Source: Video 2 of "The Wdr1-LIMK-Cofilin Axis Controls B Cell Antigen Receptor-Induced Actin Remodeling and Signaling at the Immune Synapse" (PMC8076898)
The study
The authors use A20 cells, a mouse B-lymphoma line, to test what the actin-severing protein cofilin and several of its regulators do when B cells meet antigen-like surfaces. They deplete proteins with siRNA or inhibit a cofilin kinase, then image actin, cell spreading and receptor signalling.

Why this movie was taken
It is one of a set comparing live actin in control and treated cells. This cell was co-transfected with cofilin siRNA and F-tractin-GFP, which binds F-actin (shown in grey; brighter means more F-actin signal near the glass). It was added to a coverslip coated with anti-IgG, which engages the B cell receptor. The contact site was imaged by TIRF, so only the thin layer next to the coverslip is seen. Single panel; images stated as every 1 s for 10 min, though about half the file's frames are repeats. Clock in min:s; scale bar 5 µm. The movie was matched by file number; no treatment label appears in the frames.

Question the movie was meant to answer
In a cell treated with cofilin siRNA, how do the contact area and the F-actin at the contact site, especially at its periphery, behave over time?

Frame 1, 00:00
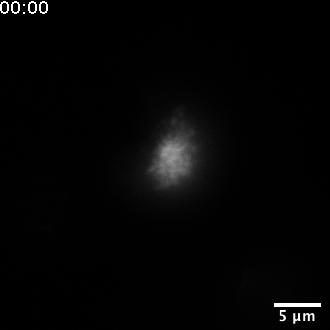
This B cell has just begun to settle on an antigen-like surface, and its cortical actin must now be rebuilt into a spreading contact. Anti-IgG on the glass crosslinks the cell's IgG receptors. In B cells generally, the resulting signalling, through Syk, Btk and Rac to WASP/WAVE and Arp2/3, drives branched actin assembly at the contact edge. That pushes the membrane outward and gathers more receptors, while a dense peripheral actin ring flows inward and helps carry receptor microclusters to the centre. Cofilin severs older, ADP-bound filaments, which opens the cortex, recycles monomers and can create new barbed ends. Its depletion tests whether spreading and the peripheral network depend on that turnover. Knockdown in this individual cell cannot be seen directly.

At clock zero the cell holds only a small footprint, roughly 5 µm wide and 8–9 µm long including a dim extension on one side. F-tractin shows a mottled F-actin patch, brightest in the middle and fading toward an uneven edge, with faint puncta in the extension and a short projection on one flank. The cell has no peripheral actin ring or broad lamellipodium yet. This fits early contact through the ruffled cortex, although a single frame cannot separate early timing from a spreading defect.

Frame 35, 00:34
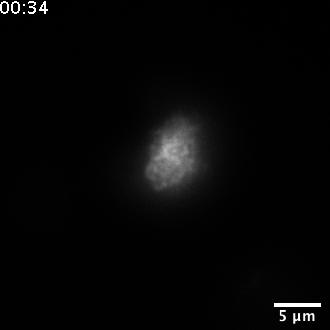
The B cell is enlarging its first foothold by filling in rather than by launching a lamellipodium. It brings cortex down between contacts it had already made, so the dim, punctate extension fills with continuous F-tractin signal and the ragged flank becomes a smoother, rounded lobe. Most of this comes by about 26 s. The footprint widens to about 6 µm and its length stays around 8–9 µm, but because dim areas fill in, the contact area that carries clear F-actin signal rises by roughly a third, one of the fastest gains a cell could make without a new protrusion. Probably the anti-IgG captures more receptors and zips the membrane onto the glass between ruffles, with some local actin assembly. TIRF cannot separate new polymerisation from existing cortex moving closer to the coverslip.

The actin inside the contact has rearranged from a compact central patch into a mesh of bright strands and dimmer gaps, so this network is still remodelling despite the siRNA treatment. The cell has only a faint rim along the rounded lobe, and its strongest F-actin remains central. No continuous peripheral ring or broad lamellipodium has formed, but at 34 s that could still be early timing.

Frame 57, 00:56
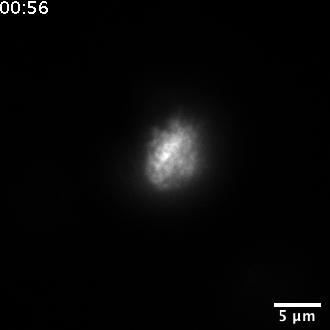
The B cell is adding F-actin within its existing foothold rather than using it to advance the edge. F-tractin brightens across much of the contact, most strongly in the interior, while the footprint stays near 6 by 8 µm. A compact focus strengthens in the middle from about 38 s, with a small dim hollow beside it, and stretches from 46 s into a dense oblique band that is clear by 50–52 s and stronger at 56 s. Receptor-driven assembly may be feeding this band, with slower filament disassembly after cofilin depletion helping it persist. Closer apposition of the cortex, or gathering of existing filaments, could also brighten it, and only a control cell could link it to cofilin.

The edge is still being remodelled locally: the faint rim on the rounded lobe is no longer distinct, and the opposite end has become ragged, with a shallow notch and a faint, short projection. These changes produce no net spreading, and nearly a minute in, the cell still lacks a peripheral actin ring or broad lamellipodium.

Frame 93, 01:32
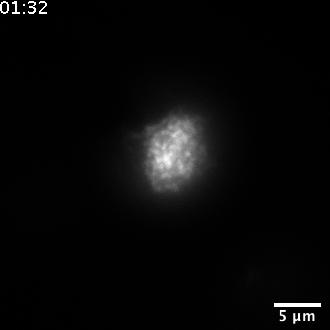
The B cell is still turning over its contact actin within seconds, while its edge advances in small, local steps. The dense oblique F-actin band starts to fragment by 01:02, is broken into separate foci by 01:08, and is replaced by a mesh of bright strands and dim gaps across the contact. The band held together for only about 10–15 s, so my suggestion that slow disassembly helped it persist now looks weak. Residual cofilin, other disassembly factors or myosin-driven rearrangement could account for its loss, as could the cortex shifting relative to the glass.

At the notched end, the cell extends a thin, dim lobe, faintly rimmed with F-actin by 01:14, which largely fills the notch by 01:26. This is probably a small Arp2/3-driven protrusion. By 01:32 a faint projection reaches beyond that shoulder and a weak fringe borders the opposite flank. Together these steps enlarge the contact by about a fifth, to roughly 6.5–7 by 8.5–9 µm, so the cell is spreading, though without a broad front. The periphery stays dimmer than the interior, with no continuous ring.

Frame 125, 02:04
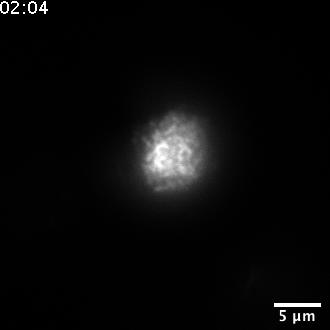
The B cell is reorganising its central actin into curved structures, while its contact broadens only slightly, to about 7 by 8.5 µm. Bright strands first converge on a point near the centre at 01:40–01:44, forming a brief star, then separate again. They begin to bend into loops by 01:56, and by 02:04 one side of the interior holds a bright C-shaped arc and the other a dimmer, partial loop, each 1.5–3 µm across. Such stars and arcs could be local Arp2/3-driven assembly around receptor-rich sites, small actin waves or myosin-bundled filaments. They could also mark the rims of cortex bulging away from the glass, and F-tractin alone cannot distinguish these.

Most of the small gain in contact comes as the faint fringe along one flank fills in by about 01:48. The projection beyond the opposite shoulder persists as faint puncta, and short, oblique F-actin spikes join it there by 02:04, suggesting local protrusion. A dim margin, clearest at one end, borders the bright interior, with no continuous ring. That alone does not yet point to cofilin: a control-siRNA cell filmed the same way also has a dim margin around a bright interior at two minutes, although its contact is already several times larger.

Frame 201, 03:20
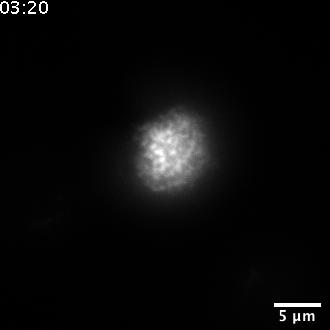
The B cell is now spreading by local protrusion and infilling, which rounds its contact without launching a broad advancing front. On the shoulder that bore oblique spikes, it puts out a dim lobe by 02:16, outlined by a loop of F-actin by 02:28. Over the next 15 s the lobe broadens and joins the main contact. An indentation beside it, clear at 02:56, then largely fills by 03:20. This order fits a small Arp2/3-driven protrusion followed by adhesion of the neighbouring membrane through bound receptors, though cortex settling into the TIRF layer could contribute. The opposite flank also gains a dim fringe, and the footprint reaches about 7.5 by 9 µm.

The earlier central arcs dissolve by about 02:16, but the cell makes similar ones again: a bright arch around a dimmer middle at 02:34–02:40, and a small loop around a focus at 03:06–03:12. Each lasts about ten seconds, so curved actin is a recurring, short-lived arrangement here. Between them lies a shifting mesh with bright foci off-centre, toward one flank. Interior F-actin therefore still reorganises quickly, while the margin stays dimmer and lacks a continuous ring. The cell can make protrusions after siRNA treatment, but has not sustained them around its whole edge.

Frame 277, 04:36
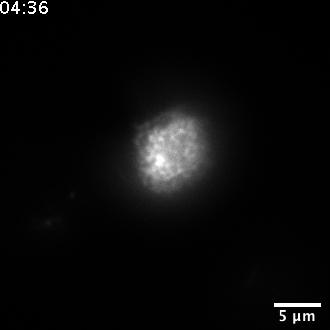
The B cell has almost stopped gaining ground and is redistributing F-actin inside a contact of nearly constant size, still about 7.5 by 9 µm. A pair of foci near one flank brightens from about 03:22 and breaks up by 03:50. F-actin then gathers toward that flank again, forming an elongated bright zone by 04:12 that strengthens by 04:24 and gives way to a focus just over 1 µm wide by 04:36. Local Arp2/3-driven assembly or myosin-driven gathering could produce this, as could cortex pressing closer to the glass.

Around nearly the whole contact, F-actin features in the outer few micrometres now drift inward, at roughly 0.8 µm per minute, so the cell keeps a slow retrograde flow while its edge stands still. New filaments are probably still added at the margin but carried inward instead of pushing the edge out. A small corner protrudes beside the flank by 03:58 and persists as a dim lobe without spreading along the edge.

An F-actin-poor margin borders the contact, without a peripheral ring or a cleared centre. The bright centre is not in itself abnormal, because a control-siRNA cell also keeps one at this time. That cell differs in having spread several times further and in starting to outline its edge with a thin F-actin rim.

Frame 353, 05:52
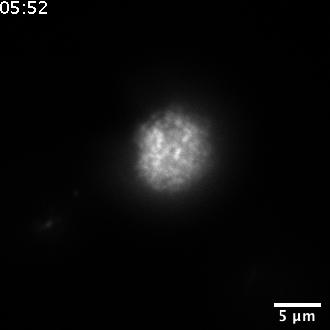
The B cell carries its concentrated F-actin inward and then disperses it into a more even network, without turning it into spreading. The focus near one flank stretches into a short band at 04:48, is compact again at 05:00, fragments by 05:14 and is lost in the mesh by 05:28. Before it fragments it moves about 1 µm toward the centre in some 40 s, in the same direction as the slow inward flow of the surrounding network but somewhat faster, which fits retrograde flow helped by myosin contraction. Including the bright zone that preceded it, this enrichment lasted about a minute, longer than the earlier band and arcs. Local assembly probably waned while disassembly or rearrangement spread the filaments, although cortex lifting from the glass would look similar.

The dim margins and corner lobe fill with F-actin mesh, so the contact becomes rounder and the contrast between interior and periphery weakens slightly. My description of an F-actin-poor margin therefore fits a little less well now. The footprint stays near 7.5–8 by 9 µm, so the edge is gaining F-actin signal with little advance. By 05:52 short bright strands, including one along the favoured flank, and a small dim gap have formed inside, but the centre has not cleared and no peripheral ring has formed.

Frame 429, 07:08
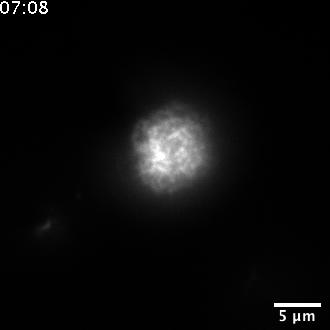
The B cell is concentrating F-actin inside its contact again while pushing out only thin, F-actin-poor margins. Two clusters brighten along one flank by about 06:00, and by 06:16 one becomes a strong focus. The enrichment persists to 07:08, but changes shape: between 06:32 and 06:48 strands extend from the focus along the flank and across one end, partly framing a dimmer area, then form an elongated band by 06:56 and a branching cluster. A region that stays enriched for over a minute while its strands rearrange suggests sustained local assembly or myosin-driven gathering, perhaps with slower filament loss after cofilin depletion; closer apposition to the glass remains possible. The peripheral network still drifts inward, at roughly 1 µm per minute, so the edge is treadmilling without net advance.

By 06:44 a dim lobe with a faint F-actin rim borders that flank, and by 06:56 a dim fringe extends one end. These probably reflect weak Arp2/3-driven protrusion or settling membrane, and bring the footprint to only about 8 by 9.5 µm. The more even margin I described at 05:52 was therefore temporary. Small dim gaps lie among the interior strands, but the centre has not cleared and no peripheral ring has formed after seven minutes.

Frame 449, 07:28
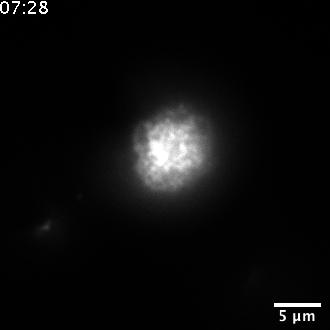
The B cell is building up F-actin in its interior while its edge stays almost still. The branching strands of the off-centre cluster thicken and merge from about 07:10 into a dense patch roughly 2 by 2.5 µm by 07:28. F-tractin also brightens across the rest of the interior, where strands around a small dim gap reorganise and a second, smaller focus appears opposite the patch. This enrichment has now lasted nearly a minute and a half, so local assembly probably outpaces filament loss there, perhaps helped by cofilin depletion. Myosin-driven gathering could contribute. So could closer cortex apposition, since the out-of-focus haze around the contact rises as well, and saturated signal may hide strands still turning over within the patch.

The interior brightens by about a fifth, roughly twice the proportional gain of the margins, so it now stands out more sharply. The fringe at one end becomes slightly ragged, but the footprint stays near 8 by 9 µm. The added actin is therefore not driving spreading, and the cell is moving further from the typical ring-and-cleared-centre arrangement.

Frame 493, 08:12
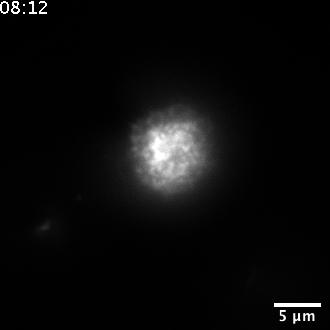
The B cell is partly dispersing the F-actin it had built up inside its contact, while keeping one off-centre enrichment that has now lasted about two minutes. The dense patch stays bright but changes outline throughout, and by 08:12 it has opened into an irregular, branched cluster. The smaller focus opposite has lost its prominence by 07:50, leaving finer strands and a dim area beside the patch. Assembly probably persists at the patch and wanes elsewhere, with slower filament loss after cofilin depletion perhaps helping; myosin-driven gathering or uneven contact with the glass remains possible.

The margins fill with F-actin mesh by 07:44–07:50, making the contact rounder, but a dim fringe returns at one end by 08:12. The flank beside the patch gains faint puncta and edges outward slightly. These weak, reversible changes bring the footprint to only about 8 by 9.5 µm. After eight minutes, the cell still has no peripheral ring, and the small dim area is not a cleared centre.

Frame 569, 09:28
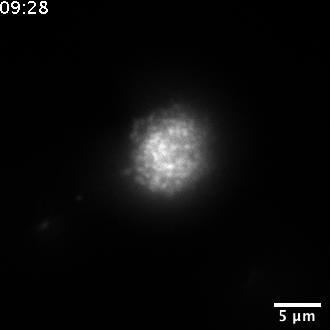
The B cell is dismantling its long-lived F-actin patch and returning to a more even mesh, again without spreading. The patch loses brightness by 08:24, narrows to a small focus by 08:36 and breaks into short strands by 08:50. As it shrinks, thin curved strands briefly frame dim gaps opposite it, at 08:24–08:42. The strands keep rearranging, and the network stays somewhat denser off-centre. Bleaching does not explain the loss, because interior signal stops falling by about 08:32 and then holds steady; assembly at the patch has probably waned while filaments disassembled or were carried inward with the flow, which continues around the contact at about 1 µm per minute. Even the most persistent enrichment was therefore reversible, which weakens my suggestion that slow filament loss sustained it.

At the edge, the cell puts out a thin F-actin projection from one flank by 08:50. It is still there at 09:28 but has not broadened into a lamellipodium. From about 09:10 a dim lobe rimmed by F-actin stands out on the nearby shoulder, and one end has a ragged fringe. The footprint remains about 8 by 9.5 µm. Near the end of the recording, there is still no peripheral ring or cleared centre, consistent with impaired spreading and peripheral assembly.

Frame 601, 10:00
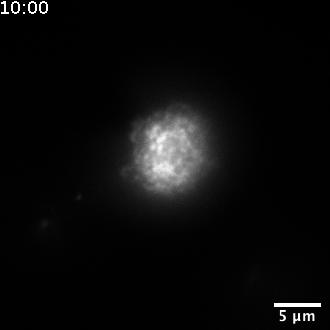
The B cell ends the recording still reorganising its interior actin, with little further spreading. The mesh gathers into two off-centre enrichments by about 09:44, and by 10:00 one is a cluster of foci and the other a patch 1–1.5 µm wide. With dimmer strands opposite, they partly enclose a smoother, less bright area. This could be local assembly, myosin-driven gathering or a fold of cortex nearer the glass. It is not the typical peripheral ring, because it lies well inside the edge and the enclosed area keeps substantial F-actin. The thin flank projection, which I said had not broadened, becomes a small, faintly rimmed lobe by about 09:50, and similar dim lobes edge the shoulder and one end, suggesting weak local protrusion or blebs touching the glass.

Over ten minutes the contact roughly doubled in area, from about 30 to 67 µm², ending near 8 by 9.5 µm. Cells given control siRNA or vehicle in the same set grew about five- and fourfold, to roughly 550 and 210 µm², and their edges became relatively richer in F-actin as their centres dimmed. This cell did neither, although it kept a slow inward actin flow. That fits cofilin supporting spreading and peripheral organisation, but these are single cells that began at different sizes, and knockdown here is unconfirmed.

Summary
When anti-IgG crosslinks B cell receptors, signalling normally drives Arp2/3-branched actin at the contact edge. The cell spreads, then typically forms a peripheral F-actin ring around an actin-depleted centre. Cofilin severs old filaments, supplying monomers and potentially new barbed ends.

This siRNA-treated cell began with a patchy foothold about 5 by 8–9 µm. It filled in gaps between its first contacts (to 00:34), then widened through local lobes and infilling to about 7.5 by 9 µm by 03:20. After that it crept up by only about a fifth in area, ending near 8 by 9.5 µm.

Its interior actin stayed dynamic: a band lasted 10–15 s (around 00:52), stars and arcs came and went (01:40–02:16, again at 02:34–02:40), and off-centre enrichments lasted about one minute (04:12–05:14) and about two and a half minutes (06:00–08:36). The longest peaked as a dense patch near 07:28, then dispersed. New enrichments formed by 09:44. Local assembly, myosin-driven gathering or closer cortex apposition could each contribute. From about 03:20 the outer network also drifted inward around most of the contact, at roughly 0.8–1.1 µm per minute.

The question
The contact area roughly doubled, from about 30 to 67 µm², with some three quarters of the gain before 03:20 (compare 00:00, 04:36 and 10:00). Peripheral F-actin was always weaker than interior F-actin, least so around 05:52 and most so after 07:28. Faintly rimmed lobes formed, but no broad lamellipodium or continuous peripheral ring lasted, and the centre never cleared. The partial arrangement at 10:00 lies inside the edge and encloses considerable F-actin. Retrograde flow nevertheless persisted, so edge assembly had probably not stopped.

In the same set, a control-siRNA cell grew about fivefold, to 550 µm², and gained a thin rim of F-actin at its edge; a vehicle-treated cell grew about fourfold, to 210 µm², with a bright edge and inward-moving actin. A20 cells in other work reached about 150 µm² in ten minutes with large lamellipodia (PMC6591008). This cell therefore spread poorly. Its dim margin and bright centre became distinctive only late, because the control-siRNA cell also had them at 02:04 and still had a bright centre at 04:36. The comparison rests on one cell per condition, with different starting sizes and unverified knockdown, so it is consistent with a cofilin requirement without establishing one.

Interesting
F-actin enrichments repeatedly favoured one side of the contact (04:36, 07:28, 10:00). A persistent receptor-rich or polarity site could bias assembly there. I am fairly sure of the bias, unsure of the cause. Imaging F-tractin with labelled receptors, Arp2/3 and centrosome, alongside a membrane marker to detect uneven apposition, would test this.

Peripheral F-actin kept moving inward after 03:20 while the edge hardly advanced, and interior F-actin surged by 07:28. New filaments may be spent on retrograde flow, or interior filaments may trap monomers needed at the edge. The uncoupling is visible; the mechanism is a guess. Photobleaching actin-GFP at patch and edge, and rescue with siRNA-resistant cofilin, could separate these.

Dim, faintly rimmed lobes repeatedly formed at the margin (04:36, 10:00). They could be short-lived lamellipodia or blebs touching the glass, suggesting that protrusion starts but is poorly sustained. Confidence in their identity is low. A membrane marker would show their shape; Arp2/3 inhibition should suppress lamellipodia, and myosin inhibition blebs.

